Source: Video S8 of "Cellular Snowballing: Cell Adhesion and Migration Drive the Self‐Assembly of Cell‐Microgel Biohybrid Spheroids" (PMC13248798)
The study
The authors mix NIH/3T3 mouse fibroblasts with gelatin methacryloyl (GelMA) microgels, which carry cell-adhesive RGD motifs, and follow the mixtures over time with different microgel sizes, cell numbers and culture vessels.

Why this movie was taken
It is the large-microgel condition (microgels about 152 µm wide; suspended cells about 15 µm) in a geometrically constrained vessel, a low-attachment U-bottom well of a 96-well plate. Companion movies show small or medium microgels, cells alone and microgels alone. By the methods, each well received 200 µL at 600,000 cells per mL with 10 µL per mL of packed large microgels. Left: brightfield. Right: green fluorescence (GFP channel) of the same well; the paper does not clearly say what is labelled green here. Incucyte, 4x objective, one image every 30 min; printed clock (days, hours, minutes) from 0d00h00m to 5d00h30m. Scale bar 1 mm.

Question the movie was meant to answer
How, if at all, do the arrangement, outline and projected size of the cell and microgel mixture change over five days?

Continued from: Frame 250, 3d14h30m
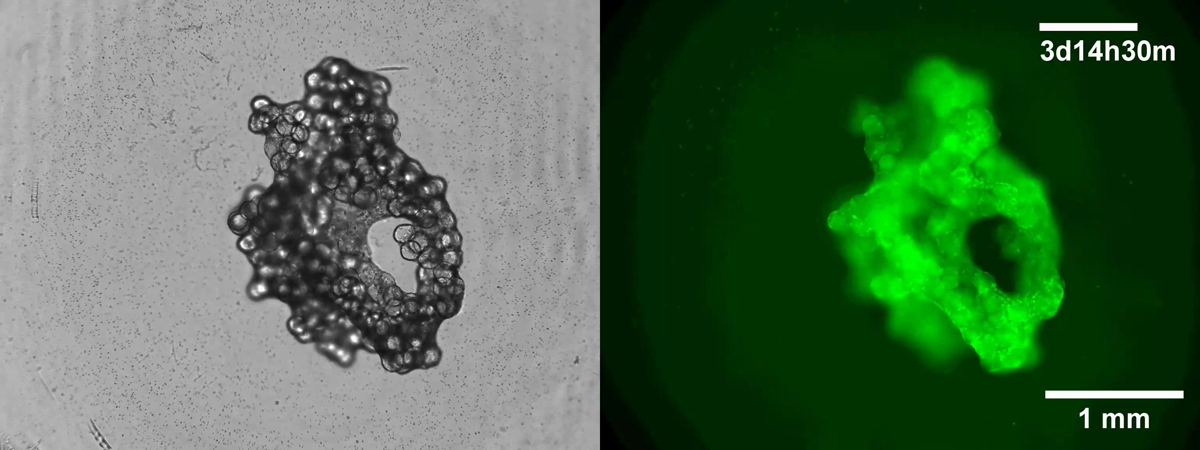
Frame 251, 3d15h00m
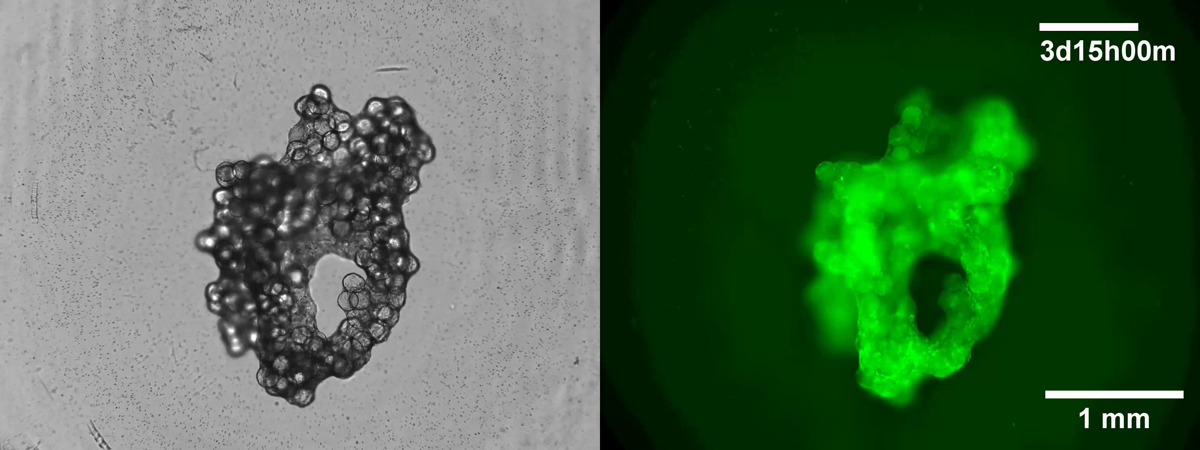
The fibroblasts now bind the beads into one coherent body that turns almost rigidly on the low-attachment wall. In half an hour it swings clockwise by roughly 37° and its centre moves by about 0.3 mm, while marks on the well stay put. The former left corner becomes the upper-left shoulder, yet its distance from the bottom tip, and that from the old top to the tip, hardly change. Outer width and height therefore report orientation here, not contraction.

This far exceeds the gradual, opposite turn before 1d08h30m. Actomyosin contraction alone would be expected to change the shape, so sudden release of a last wall contact or a disturbance of the well is more likely; the frames cannot separate them.

The gap, the beads projecting into it and its dotted lining of bright, probably cellular, spots turn together. The cell-lined lower flank also stays straight, and blurred beads beside it stay blurred, which suggests mainly in-plane turning with cell–bead links intact.

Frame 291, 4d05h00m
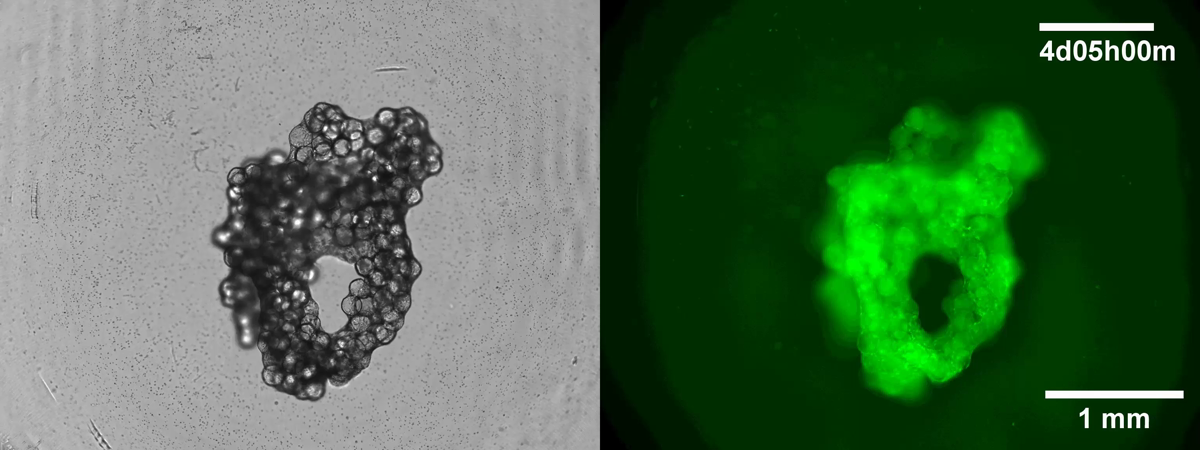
The fibroblasts resume gradual contraction, now mostly shortening the network from above. No sudden slip or large turn follows the swing, so the outer dimensions again report mainly shape: height falls from about 2.3 to 2.15 mm and width from about 1.7 to 1.65 mm. The top lobe sinks by roughly 0.13 mm and the left side moves inward by about 0.1 mm, both fairly steadily, while the upper-right lobe shifts slightly outward. The earlier creep was therefore not a final packing limit.

Beads in the top lobe crowd down toward the body, and a thin, cell-like line keeps spanning the notch between lobe and upper-left shoulder. This fits a multicellular bridge under actomyosin tension, though tilting may contribute, as bead focus there also changes.

The large gap barely narrows. Beads projecting into it settle closer to its right margin, still dotted with bright, probably cellular, spots, so cells seem to tighten the surrounding ring more than fill the opening.

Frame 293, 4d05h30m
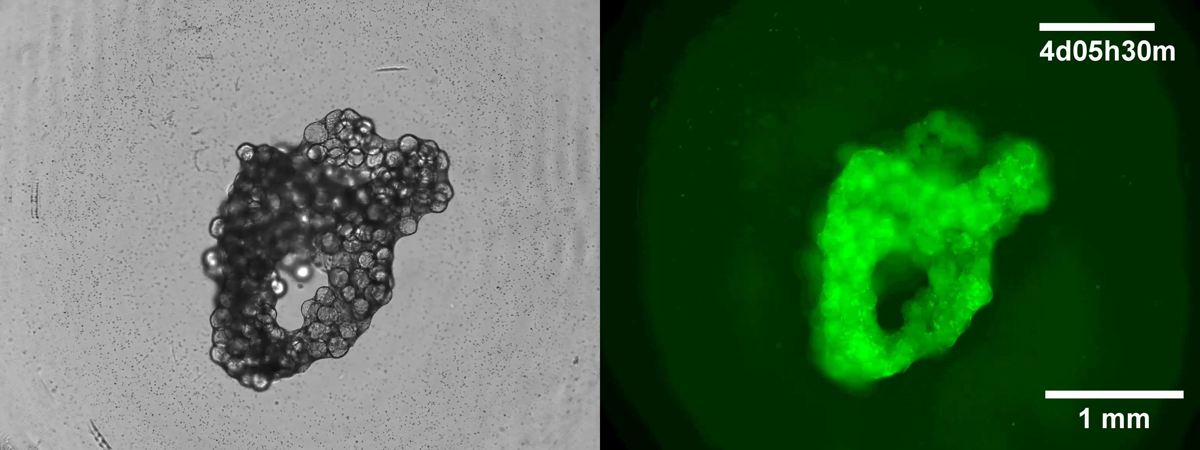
The fibroblast–bead body makes another sudden move, turning and tilting as a linked tissue. In half an hour the bottom tip swings left by almost 0.4 mm while the upper-right lobe drops by about 0.25 mm, a clockwise turn of nearly 20° while the main well marks stay put. Width rises to about 1.8 mm and height falls to about 2 mm, so neither reports contraction here.

Unlike the nearly rigid swing at 3d15h, this one changes the projected shape. The long span from lobe to bottom tip is kept, but the body becomes slightly narrower across it and loses about 4% of its projected area. The blurred left strand largely merges with the flank, and out-of-focus beads cover the upper part of the gap, about a quarter of its clear area. Dim green haze there suggests overlap, not cells filling the opening. Slow actomyosin pulling may have unbalanced the body, but slipping on the low-attachment wall or a well disturbance better fits the speed.

Bright, cell-like outlines come into focus on the upper-right lobe, and the lower-right flank stays continuous and smooth-edged, so cells probably still hold the beads together.

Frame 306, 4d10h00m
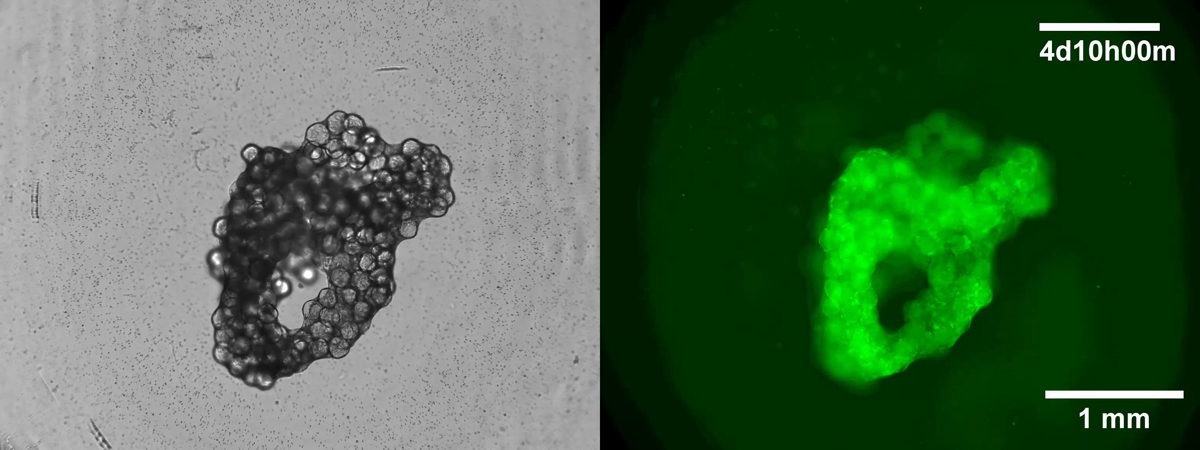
The fibroblasts now hold the bead body in the pose left by its last turn, with only a slow inward creep on the left. The left flank and upper-left shoulder move in by about 0.02–0.04 mm and the upper-right lobe shifts outward by a similar amount or less. Width and height therefore barely change, and this may be slight drift or tilting instead of net contraction. The body does not spring back, so the new arrangement is stable, probably because cell–bead links, tight packing and the curved wall together support it.

The large gap keeps its smooth upper edge but loses a little over a tenth of its clear area, which fits continued slow pulling around it or further tilting of the beads that lean over it. The top lobe stays attached. Dotted, cell-like outlines sharpen along the left margin as those on the upper-right lobe soften. That opposite focus change suggests a slight tilt, not new cell coverage.

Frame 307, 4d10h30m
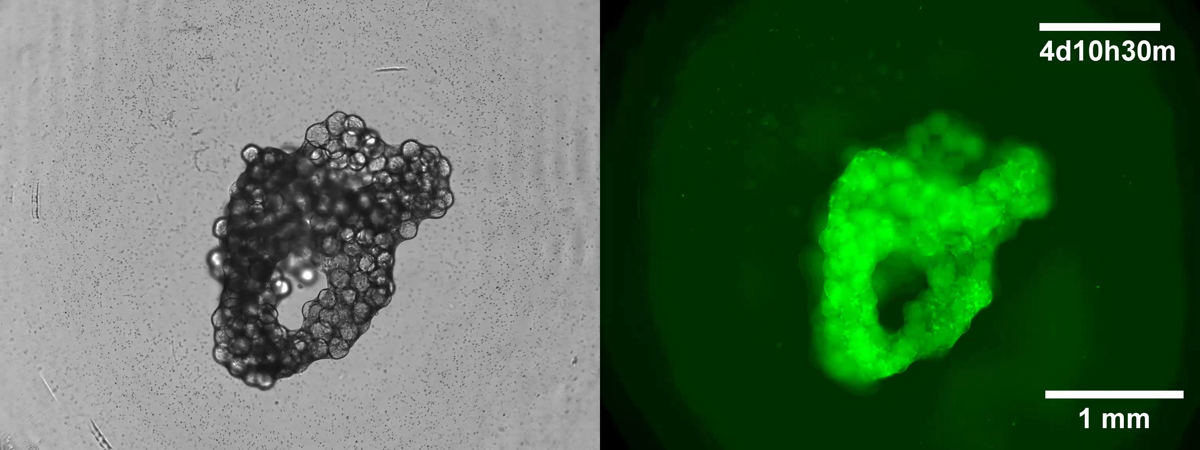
The fibroblasts keep the bead body in the same pose, with no visible contraction, turn or slip in this half hour. The outline, the upper-right lobe, the large gap and the beads projecting into it all stay in place to within about 0.01–0.02 mm, so width and height remain near 1.8 and 2 mm. Stillness over one interval does not mean that the cells have relaxed: at the recent creep rate, shortening would be too small to see, and the cell pull may be nearly balanced by the resistance of tightly packed beads.

The bright, cell-like threads along the lower edge soften slightly, while a small dark slit between beads above the right flank looks a little clearer. Marks on the well change focus as well, so this is probably focal drift, not cells retracting or a new opening. The stable pose supports the earlier view that the last turn left the body in a settled arrangement.

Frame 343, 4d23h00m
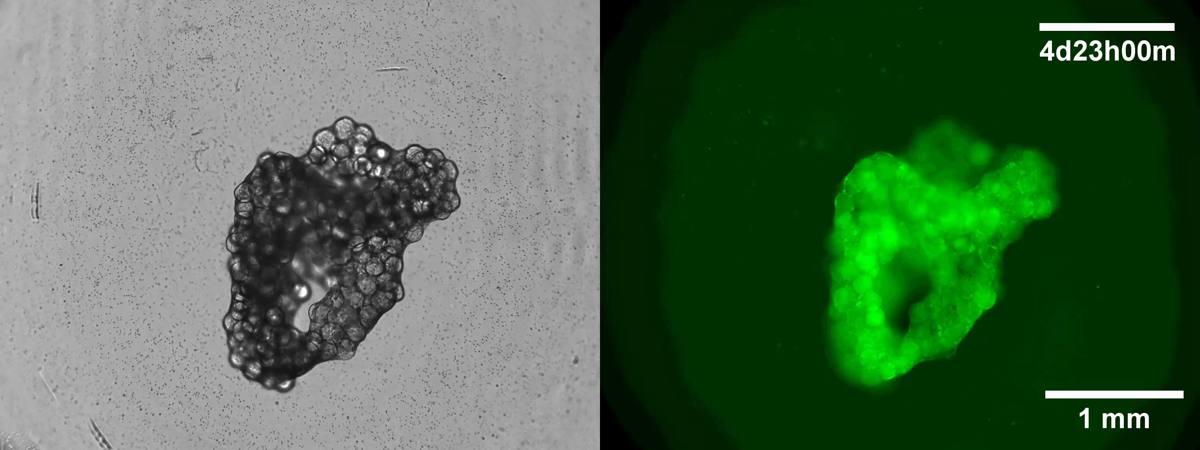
The fibroblasts keep shortening the body from its left side, and the large gap narrows to a slit. The left flank moves inward by about 0.1 mm at a fairly steady pace, while the upper-right lobe and lower-right flank shift outward by only about 0.04–0.07 mm. Width therefore falls slightly, to about 1.7 mm, and height stays near 2 mm. The bottom tip drifts steadily the same way, so a slow slide or slight turn accompanies contraction.

The gap's left margin closes on beads at its right margin that hold their place. Its clear area shrinks throughout the interval, losing more than half in all. This fits cells pulling across the ring, but blurred beads and green haze now cover its upper part, so overlap accounts for some of the loss. A bead that protruded from the upper-left shoulder is tucked into the outline late on.

Thin, probably cellular, outlines sharpen along the left edge as the bright spots on the lower-right flank fade. Tilt or focus could explain both, so this does not show cells redistributing. The still pose at 4d10h30m was a pause too short to show slow remodelling, not its end.

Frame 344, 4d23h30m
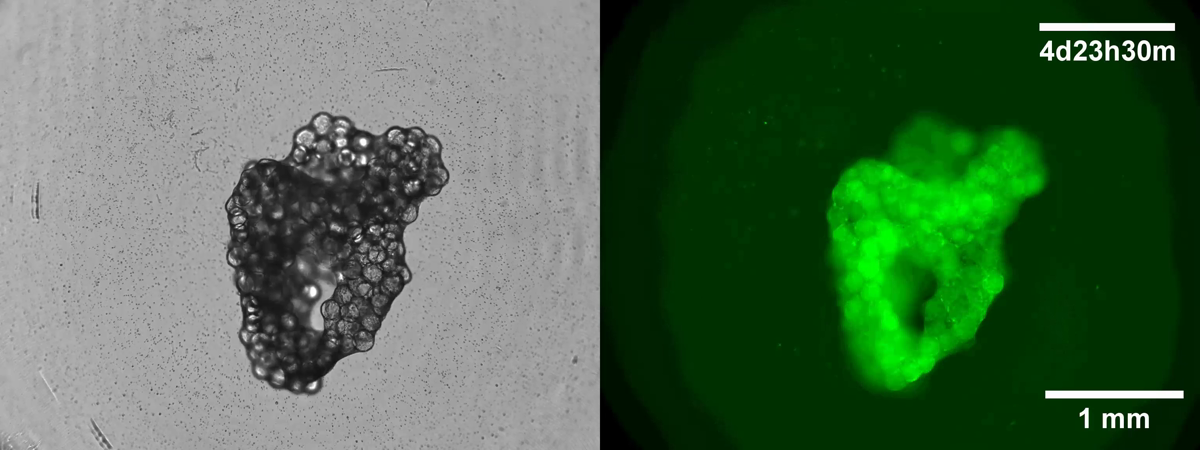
The fibroblast–bead body makes another sudden turn, this time counterclockwise by roughly 10°, opposite to the last two swings. In half an hour the top lobe moves left and the bottom tip right, each by about 0.15 mm, while the upper-right lobe rises, the upper-left shoulder sinks, and marks on the well stay put. The span from top lobe to bottom tip is unchanged, so the slightly smaller width (about 1.65 mm) and greater height (about 2.05 mm) mainly report orientation, not contraction.

Slow actomyosin pulling may have shifted the balance, but a slip on the low-attachment wall or a well disturbance better fits the speed. The reversed direction argues against steady cell-driven rotation.

The slit-like gap, the beads beside it and the bright-rimmed bead on the right flank turn together, so cell–bead links hold. Cell-like threads blur along the upper-left edge and sharpen on the right flank, probably through slight tilt or refocusing. The gap remains open, but its clear part shrinks by roughly a quarter; in half an hour that is more likely overlap from tilting than cells closing it.

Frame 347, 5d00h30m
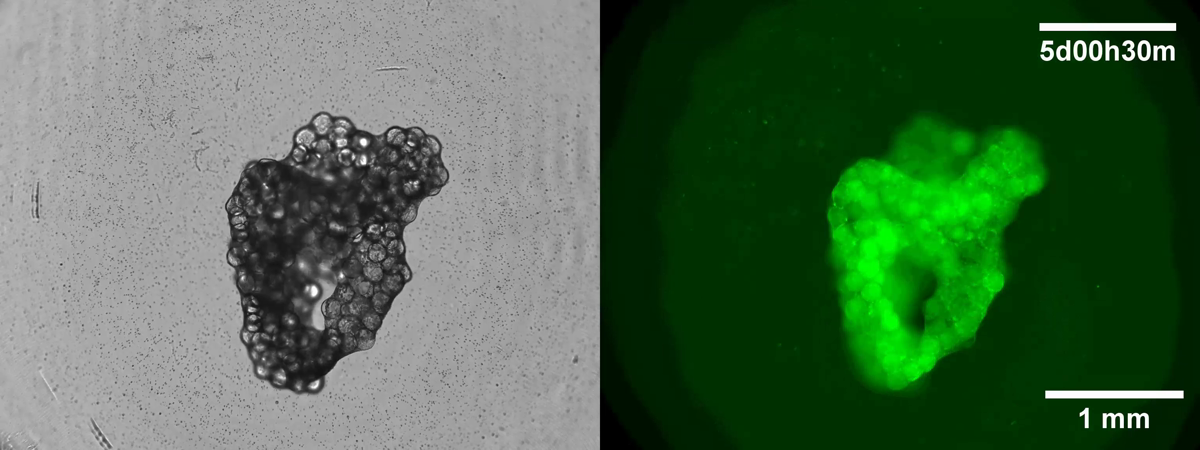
The fibroblasts hold the bead body in the pose left by its last turn, with no visible contraction, slip or spring-back in this final hour. Outline, lobes, slit-like gap and the beads beside it stay in place, so width and height remain about 1.65 and 2.05 mm. Thin, cell-like outlines on the upper-right lobe sharpen slightly as bright spots on the right flank soften, probably a small focus change rather than cell movement. An hour is too short to tell balanced forces from the slow creep seen before.

Over five days, a loose round bed over 3 mm across has become a compact, irregular body that moves as one piece. Small cells can evidently link and draw together beads ten times their width, probably through integrin adhesion and actomyosin tension. Folding and bead stacking account for part of the lost projected area, and the persistent gap and lobes show that compaction is still incomplete: the cells have not rounded the body into a smooth spheroid.

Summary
Fibroblasts probably grip the RGD-bearing GelMA microgels through integrins, link neighbouring beads and pull with actomyosin; in other work, NIH/3T3 microtissues pull on flexible pillars (PMC12187822). The low-attachment wall resists little, so the beads themselves move. At the start the mixture is a loose, roughly round bed over 3 mm across, with cells or small clumps dotting the beads. It draws in fastest within the first hours, and its straightening flanks suggest shared tension; net shrinkage pauses between about 4 and 8 h, then resumes. By 15 h clumps have flattened onto beads; by 1d01h a smooth concave bridge spans several of them. Contraction is uneven: flanks buckle, corners yield late, and the upper part folds. From 1d16h, slow tightening is punctuated by sudden shifts, slips and turns, notably at 1d16h–1d16h30m, 2d04h, 2d16h30m, 3d15h, 4d05h30m and 4d23h30m, during which the beads stay linked. Left-sided shortening continues and the large gap narrows steadily after 4d05h30m, to a slit by 4d23h. The final body, about 1.65 by 2.05 mm, is compact, lobed and still not closed.

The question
The mixture changes from a loose, round bed of separate beads into a linked, irregular body. It becomes angular, then kite-shaped, then lobed around a persistent gap. Its projected area falls to roughly a quarter. More than a third of that loss comes in the first 3 h, about half by 12 h and nearly nine tenths by three days. Frames at 0d00h00m, 0d03h00m, 1d16h00m, 2d16h30m and 5d00h30m show this best. The movie answers the descriptive question clearly, although the cropped first bed makes the area ratio approximate. It answers the mechanism only partly: folding, stacking and tilt reduce the outline too. The companion wells help: medium beads without cells settle slightly in the first half hour and then stay still for five days, while cells alone compact into a small, strongly green spheroid. Compaction therefore needs cells, although no well here tests actomyosin. With small microgels the body becomes a dense, smooth-edged mass, whereas medium and large ones stay lobed.

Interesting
1. The body turns suddenly in both directions yet keeps its links (3d15h, 4d05h30m, 4d23h30m). Stored tension may release at weak wall contacts, or the plate may have been jolted. The three companion wells with cells show no matching jump at these clock times, although the small-microgel well also changes abruptly at 2d16h30m; it is not known whether they shared a plate. I am confident of the motion, not its cause. Compare neighbouring wells on the same plate, image faster and add blebbistatin.

2. The large gap persists while its surroundings tighten, narrowing to a slit only by 4d23h. Cells 15 µm wide may bridge bead junctions but not wide bead-free spaces. I am moderately confident, since overlap hides part of the gap. Test with confocal or light-sheet imaging of actin and nuclei, varying cell number and bead size.

3. Some regions hold for hours and then yield, as the left corner does at about 20 h, so contraction is one-sided. Patchy cell coverage or uneven wall contact could set the final shape. The delay is clear; the cause is a guess. Map early cell density against later bead displacement, and repeat with evenly premixed cells.

